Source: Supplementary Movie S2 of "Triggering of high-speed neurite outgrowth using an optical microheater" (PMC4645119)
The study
The authors focus a 1,455-nm infrared laser, which water absorbs strongly, near cultured rat hippocampal neurons to make a small local temperature gradient. They film the cells and test whether and how neurites respond, and whether calcium, the cytoskeleton and molecular motors are involved.

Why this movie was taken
It is part of the basic description of neurons under local heating, with no inhibitor mentioned. Single panel, transmitted-light view of an unlabelled cell; no fluorescent marker. Uneven background was subtracted. A yellow circle marks the heat source. Starting temperature 36 °C, laser power 11 mW (about 5 °C rise reported at this power in related experiments). Neurons were generally used after 12–24 h in culture; the age of this cell is not stated. The printed clock runs from -60 s to 180 s over 241 frames, about 1 s apart. Time 0 is probably laser on; heating lasts 60 s in most of the paper's experiments, but this is not stated for this movie. Scale bar 10 µm.

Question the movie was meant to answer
Does the shape of the neuron, including its neurites, change before, during or after local heating, and if so where and when?

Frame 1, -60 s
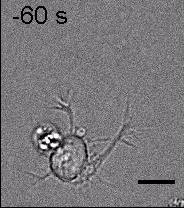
This young hippocampal neuron, still at 36 °C before heating, is building its first processes. Its oval soma, roughly 10 by 12 µm and with granular contents, sends a slender neurite away from its upper edge, which forks into fine, filopodia-like tips. A thicker neurite leaves the opposite flank and runs obliquely for about 20 µm before splaying into several thin branches; shorter processes emerge elsewhere. This layout fits an early, probably not yet clearly polarized stage, so I would not call any process the axon. The highly refractile round body against the soma is probably a dying cell or debris.

In such neurons generally, microtubules support the neurite shaft and carry motor-driven transport, while actin assembly and retrograde flow drive the growth cone and its filopodia. Whether a tip advances, pauses or retracts depends on the balance between polymerization, motor forces and adhesion, with calcium as one regulator. All of these can depend on temperature, so a local gradient of a few degrees could shift that balance on one side of the cell.

No heat-source mark is visible yet, and one frame cannot show whether the tips are moving. The coming minute supplies the baseline against which any response must be judged.

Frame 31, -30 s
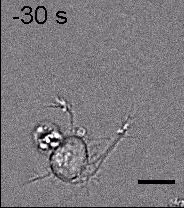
The neuron is already remodelling its neurite ends before any heat mark appears. At the end of the thick neurite, the splayed side branches draw in from about -50 s, and by -40 s they have folded into one compact, refractile body about 4 µm long, which looks more fragmented by -30 s. The upper neurite gathers its forked tip over the same period, and the two-pronged process on the opposite side of the soma narrows to a single strand. The shafts and soma outline largely persist, so this is mainly a collapse of the fine distal extensions.

The brighter tips suggest that spread membrane and cytoplasm have thickened, probably as adhesions loosen and actomyosin contracts faster than actin extends the edge. Near-simultaneous change at several tips hints at a cell-wide trigger, perhaps a calcium transient or a disturbance of the medium, but nothing here tests that. A focus shift alone would not fold the branches together. The baseline is therefore not quiet, and later retraction cannot automatically be credited to heat.

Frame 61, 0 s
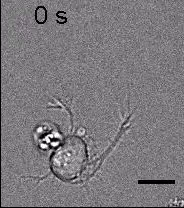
The neuron re-opens its collapsed neurite ends before heating, so the earlier collapse was one phase of a reversible cycle. At the end of the thick neurite, the compact refractile body loosens by -25 s. It becomes a short, bright prong beside the main tip by -20 s, and this prong lengthens and thins through -10 s. By 0 s the end is again a spray of fine branches, one very faint and several micrometres long. The upper neurite keeps changing its number and angle of prongs, and the process on the far side of the soma forks again. The soma and shafts hold their place.

Filopodia extending by actin polymerization, as bundled membrane flattens back onto the substrate, would probably explain this speed. My earlier suggestion of a cell-wide trigger is now weaker: ordinary, loosely timed tip cycling is enough. With no heat mark yet, the baseline is active tips with little net growth, so a heat response would have to show as sustained or directed change.

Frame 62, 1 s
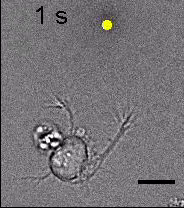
The neuron has just entered a temperature gradient, and its architecture has not yet measurably responded. The heat mark appears at 1 s, in cell-free space about 24 µm from the main ends of both the upper and the thick neurite, roughly 37 µm from the soma centre and nearly 50 µm from the tip of the process on the far side. A very faint strand that has led the thick neurite through much of the baseline reaches closer, to about 17 µm. Heat diffuses across such distances in water within milliseconds to tens of milliseconds, so the near tips are probably already warmer than the far one, though by less than at the source.

The soma and shafts hold their place. The fine prongs on both near neurites look rearranged, but this is within baseline flicker, and the faint leading strand is still traceable. Actin assembly and motor rates may change almost at once, yet visible growth needs time to accumulate. The two near tips and the far process now form a useful internal comparison.

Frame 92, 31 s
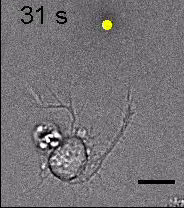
The neuron has switched from cycling its tips to sustained outgrowth at all three main processes, the first change that clearly exceeds its baseline. From about 6 s the thick neurite's end fills out along the faint strand that already led it: the strand's tip comes only about 2 µm closer to the heat source, but its inner part thickens, and the fork behind it moves roughly 3 µm outward by 31 s. The upper neurite's bunched end opens and its sideways branch lengthens by about 6 µm, bearing long prongs, while a new filopodium rises from its base by about 20 s. The far process also gains: one prong straightens and grows to about 11 µm by 21 s, some 3 µm longer than before heating, although it points away from the source. Its sister prong swings along the soma and bunches into a refractile body.

Growth on both sides suggests that warming promotes outgrowth more clearly than it steers it. Gains of 0.1-0.2 µm/s far exceed usual neurite elongation but match filopodial extension and microtubule growth, so warming probably speeds actin or microtubule assembly, perhaps with motors pushing microtubules outward. Redistributed membrane and cytoplasm probably supply the material, since new synthesis would be too slow. Whether calcium participates cannot be seen here.

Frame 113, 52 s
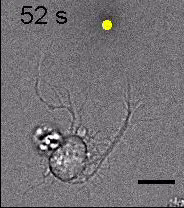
The neuron keeps extending under heat, and most of the new growth now comes from the upper neurite. Its sideways branch swings upright between 31 and 38 s, its tip hooks over toward the heated side by 42 s, and by 52 s it is a long, thin strand whose faint tip is about 8 µm closer to the source. The branch that pointed away at 31 s has therefore come round, although its path is curved rather than direct.

The branch's horizontal base shortens as its outer part sweeps inward, so part of this approach is a loosely attached branch pivoting. The rest is elongation, probably driven by microtubule growth or sliding with actin at the tip. The thick neurite gains little at its leading tip but opens a side branch several micrometres long, directed away from the source. The far process stops lengthening and bends, its refractile side prong shrinking against the soma, and the soma stays put. Having grown first, the far process argues against a response confined to the heated side; growth there may simply have reached its limit sooner, and one cell cannot rule out intrinsic differences between neurites.

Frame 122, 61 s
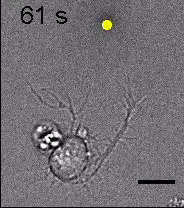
The upper neurite loses its approach to the heat while the mark is still on, mainly because its long branch swings round. The branch stays upright until about 56 s, then sweeps away from the source and by 60 s is still a long strand, with its faint tip some 6 µm farther from the source than at 52 s. The outer part then drops from view by 61 s. So sudden a loss is probably too fast for microtubule disassembly, and a whipping, poorly attached strand lifting out of focus fits at least as well as true shortening. A release of adhesion under elastic or actomyosin tension probably set off the swing. At its base, a thin arc has bent over to meet the branch, enclosing a leaf-shaped gap.

The neuron is not collapsing overall: the thick neurite keeps its fine branches, the filopodium beside the upper neurite's base persists, and the first of several new spikes emerge from the side of the soma facing away from the heat. The far process is faint but still there, now sharply bent. Heat may be promoting protrusion faster than adhesion can secure it.

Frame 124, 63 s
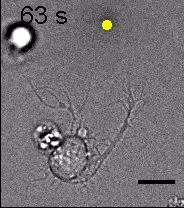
The neuron makes no clear directed change in these two seconds. The visible part of the upper neurite's long branch keeps its length and angle, so its swing has stopped, probably because tension is again balanced by adhesion. The thick neurite's fine prongs change angle, and a faint, curved side strand is clearer by 63 s, but this is within its usual tip flicker.

The far process is traceable as a thin, bent strand, and other fine strands between the soma and the thick shaft also sharpen, probably through a slight focus shift rather than sudden growth.

The bright, rounded body, about 8 µm across, that appears at 63 s is unconnected to the neuron, probably a floating cell or debris carried in by the medium. Such flow could nudge loosely attached filopodia. The heat mark is still on, so recovery after heating cannot yet be judged.

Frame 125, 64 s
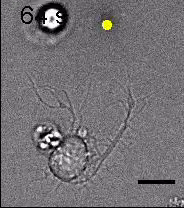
The neuron holds its overall shape through this second, with no directed change beyond its usual tip flicker. The upper neurite's long branch keeps its upright stance, angled away from the source, and although its outer end is easier to trace, one second cannot separate regrowth from a small focus change. The thin arc beside it and the thick neurite's fine prongs shift slightly, as weakly attached filopodia would, while the soma and shafts stay put.

The unattached rounded body travels about 10 µm, roughly toward the heat source, probably carried by moving medium above the neuron. The neurites are not swept the same way, which weakens my suggestion that this flow nudges them; flow is slowest at the substrate, and adhesion probably holds the strands.

The heat mark remains on after about 63 s, so heating here seems to outlast the usual 60 s, and recovery is still untested.

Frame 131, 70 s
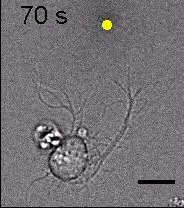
The thick neurite pushes forward again while heating continues, re-forming its tip as three well-separated fine prongs. From about 67 s the prong nearest the upper neurite straightens and points up toward the heated side, and by 70 s the faint middle prong ends roughly 3 µm closer to the source. This pace suits actin-driven filopodia. The fork itself moves only about 1 µm here, but it now lies roughly 5 µm farther out than when heating began, so former prong has steadily become shaft, probably by microtubules entering it or neighbouring strands zippering together.

The upper neurite's long branch swings back upright from about 68 s, when its outer part is again traceable. This undoes part of its earlier turn and supports the view that much of its missing length had only left focus. The thin arc still meets the branch around the leaf-shaped gap. Such repeated pivoting supports weak attachment rather than steady steering.

The far process remains present as a thin, bent strand that is easily lost in a single frame, and short spikes now surround the far side of the soma. The floating body leaves the field by 66 s, passing beside the heat source rather than gathering there, which fits drift in moving medium.

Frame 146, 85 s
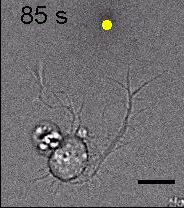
The neuron branches at both heated ends, and the new tips fan outward rather than converging on the source. In the thick neurite, the prong on the side away from the soma grows from about 4 to 12 µm, and most of that gain is already there by about 73-76 s, yet its tip ends at most 1-2 µm nearer the heat. At close to 1 µm/s this is fast even for a filopodium, so actin assembly may be joined by membrane being drawn out, or by a faint, pre-existing strand flattening into view. On the soma side of the shaft, another filopodium curls back, away from the source, reaching about 9 µm. The fork advances by about another micrometre and then stays put, roughly 7 µm beyond its position at heating onset.

The upper neurite's long branch gathers a bright, compact tip by 74 s, which opens into a two-pronged fork by 78-82 s. This resembles the bunching and reopening seen before heating, but now occurs farther out. Its leaf-shaped gap opens, so the two strands had met only transiently or overlapped. The far process keeps a bent strand while further spikes sprout near it. Heat seems to favour exploratory branching over steady steering.

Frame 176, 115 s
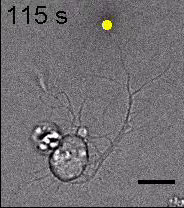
The thick neurite now makes the movie's clearest advance toward the heat. Its middle prong changes little until about 88 s, then gains roughly 6 µm by 95 s and bends inward; by 105 s its tip is about 5 µm from the source, against 12-13 µm at 85 s, and it creeps on to within about 3 µm by 115 s, where the dark halo around the source limits the reading. This qualifies my emphasis on fanning. But the prong nearest the upper neurite lengthens sideways by about 4 µm, so growth is still not uniformly directed. Close to 1 µm/s at first, then slower, suits actin-driven filopodial extension along a thin strand. Whether microtubules follow is not visible, and the fork behind it stays where it was.

The upper neurite does the opposite: its fork closes by 90-95 s into a compact, refractile spindle that persists, probably by local contraction and bunching of membrane.

From about 95 s a thin strand re-forms between the soma's upper flank and the thick shaft, reaching the shaft by 115 s, much as a similar strand did before heating. A small triangular protrusion also forms along that shaft by 110 s, and another spike leaves the far side of the soma, so remodelling is not confined to the tips or to the heated side.

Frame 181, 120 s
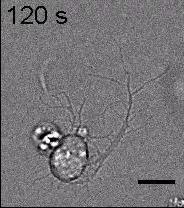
The neuron has just lost its temperature gradient, and the architecture it built under heating is still in place. The heat mark goes out at 120 s, so heating here lasted about 119 s, twice the paper's usual minute. The leading strand of the thick neurite is traceable to within about 3 µm of where the source was, so it had not retracted as it dimmed. Its sharper side prongs at 120 s may partly reflect focus or refractive changes as the medium cools, rather than sudden growth.

Smaller changes began before switch-off. The upper neurite's refractile spindle gains a faint extension from 117 s, which curves toward the source side by 120 s, probably membrane starting to spread again from the bunched tip. The triangular protrusion on the thick shaft intermittently shows a fine strand, consistent with filopodial sprouting.

Water cools within milliseconds, but adhesions and assembled filaments need not disassemble at once. The next minute tests whether the extensions persist.

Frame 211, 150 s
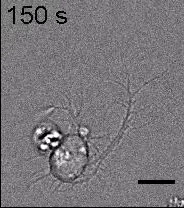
After the heat is off, the neuron's two near neurites part ways: the upper one withdraws while the thick one largely keeps its architecture. The upper neurite's refractile spindle loses its new curved extension by 125 s, then moves about 8 µm back toward the soma by 140 s, before settling with a tail pointing away from the former source. Loss of adhesion followed by actomyosin tension probably explains this. Cooling may contribute, but the tip had already bunched during heating, so the timing alone does not prove it.

The two strands near the upper neurite's base converge, and their fork shifts about 3 µm outward by 145 s, probably by lateral zippering or by spreading of a small membrane web.

The thick neurite's shaft, fork and outer prong persist, while its inner prong is about 4 µm shorter. Its leading strand is faint but still present, and its tip backs off only slightly, to about 4 µm from the former source at 150 s. Advance has therefore stopped without collapse, perhaps because actin assembly has slowed while adhesion still holds the strand. The spikes that sprouted around the far side of the soma during heating also remain.

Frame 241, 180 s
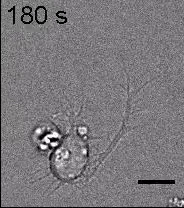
With the gradient gone for a minute, the neuron gives up more of its far-reaching branches but keeps much of what it built. The upper neurite's refractile spindle thins from about 155 s, is a narrow strand ending in a small bead at 165 s, and by 170-180 s only a short remnant remains. Its membrane and cytoplasm are probably being drawn back into the neurite base. Thin spikes rearrange around that base, so the withdrawal is local.

The thick neurite keeps its shaft, fork and outer prong, and its inner prong shows no clear further loss. Its leading strand persists, faint, with the tip drawn back another 2 µm or so, to about 6-7 µm from the former source; this is still well beyond its reach before the late advance. The filopodium that curled back from the shaft disappears over this interval. The strand between the soma's upper flank and the proximal shaft remains visible, as do spikes around the far side of the soma. A bead 1-2 µm wide becomes distinct on the soma's upper flank from 165 s, perhaps a small bleb.

Overall, heating coincided with more protrusion, partly lost afterwards. Because tips already cycled beforehand, one cell suggests but cannot prove that heat maintained it.

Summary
The neuron constantly rebuilds its neurite ends: in such cells actin drives fine protrusions, microtubules support shafts, and adhesion and contractile tension decide what stays. Before heating (-60 to 0 s) its tips bunched and reopened with little net growth. Heating appeared at 1 s and ended by 120 s. From about 6 s the thick neurite filled out along a faint strand that already led it, and its fork moved roughly 7 µm outward by 85 s. The far process, pointing away from the heat, gained about 3 µm by 21 s, and new spikes sprouted around that side of the soma from about 50 s. The upper neurite's long branch approached the source by 52 s, swung away by 61 s, forked by about 80 s and bunched into a spindle from 90-95 s. The thick neurite's leading strand extended from about 88 s to within about 3 µm of the source by 115-120 s. After heating, the spindle withdrew to a remnant by 170-180 s, while the leading strand backed off only to 6-7 µm and the shaft, fork and outer prong persisted. Probably warming speeded assembly or motor work and redistributed existing membrane, in places faster than adhesion secured it.

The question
Mostly answered for this cell. Its neurites change shape in all three periods, while the soma keeps its size. Before heating, changes are reversible tip cycling (-60, -30 and 0 s). During heating, neurites on both the near and the far side extend, and the near ones also branch and lengthen beyond baseline (31, 52, 85 and 105-120 s). Growth is uneven and often not aimed at the heat, so it looks like promoted outgrowth more than steering. Afterwards the upper branch withdraws, the inner prong shortens and the leading strand retreats by a few micrometres, but much of the thick neurite's new structure and the far-side spikes remain (150 and 180 s). Faint strands and focus limit tip measurements. One cell without its own unheated control cannot prove cause, though in a companion recording of another neuron, imposed flow without heat gave little outgrowth and heating gave much. No mechanism is tested here.

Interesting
The thick neurite's fork moves roughly 7 µm outward between 1 and 85 s and is still there at 180 s. It advances along a strand present before heating, which suggests consolidation of a filopodium into shaft, or zippering of neighbouring strands. Confidence is fairly high for the advance, low for the cause. Imaging labelled microtubules and actin would separate them.

The two near neurites, initially similarly distant from the heat, diverge: one keeps its fork and most of its leading strand, while the other bunches during heating and later withdraws. Differences in adhesion or microtubule content could explain this. Adhesion and microtubule imaging, or repeated heating of each neurite, would test it.

The far process grows early although it lies nearly 50 µm from the source and points away. A small temperature rise across the whole cell may be enough, or a signal may spread through it; confidence is moderate. Measuring temperature at both sides, with a calcium indicator, would distinguish them.

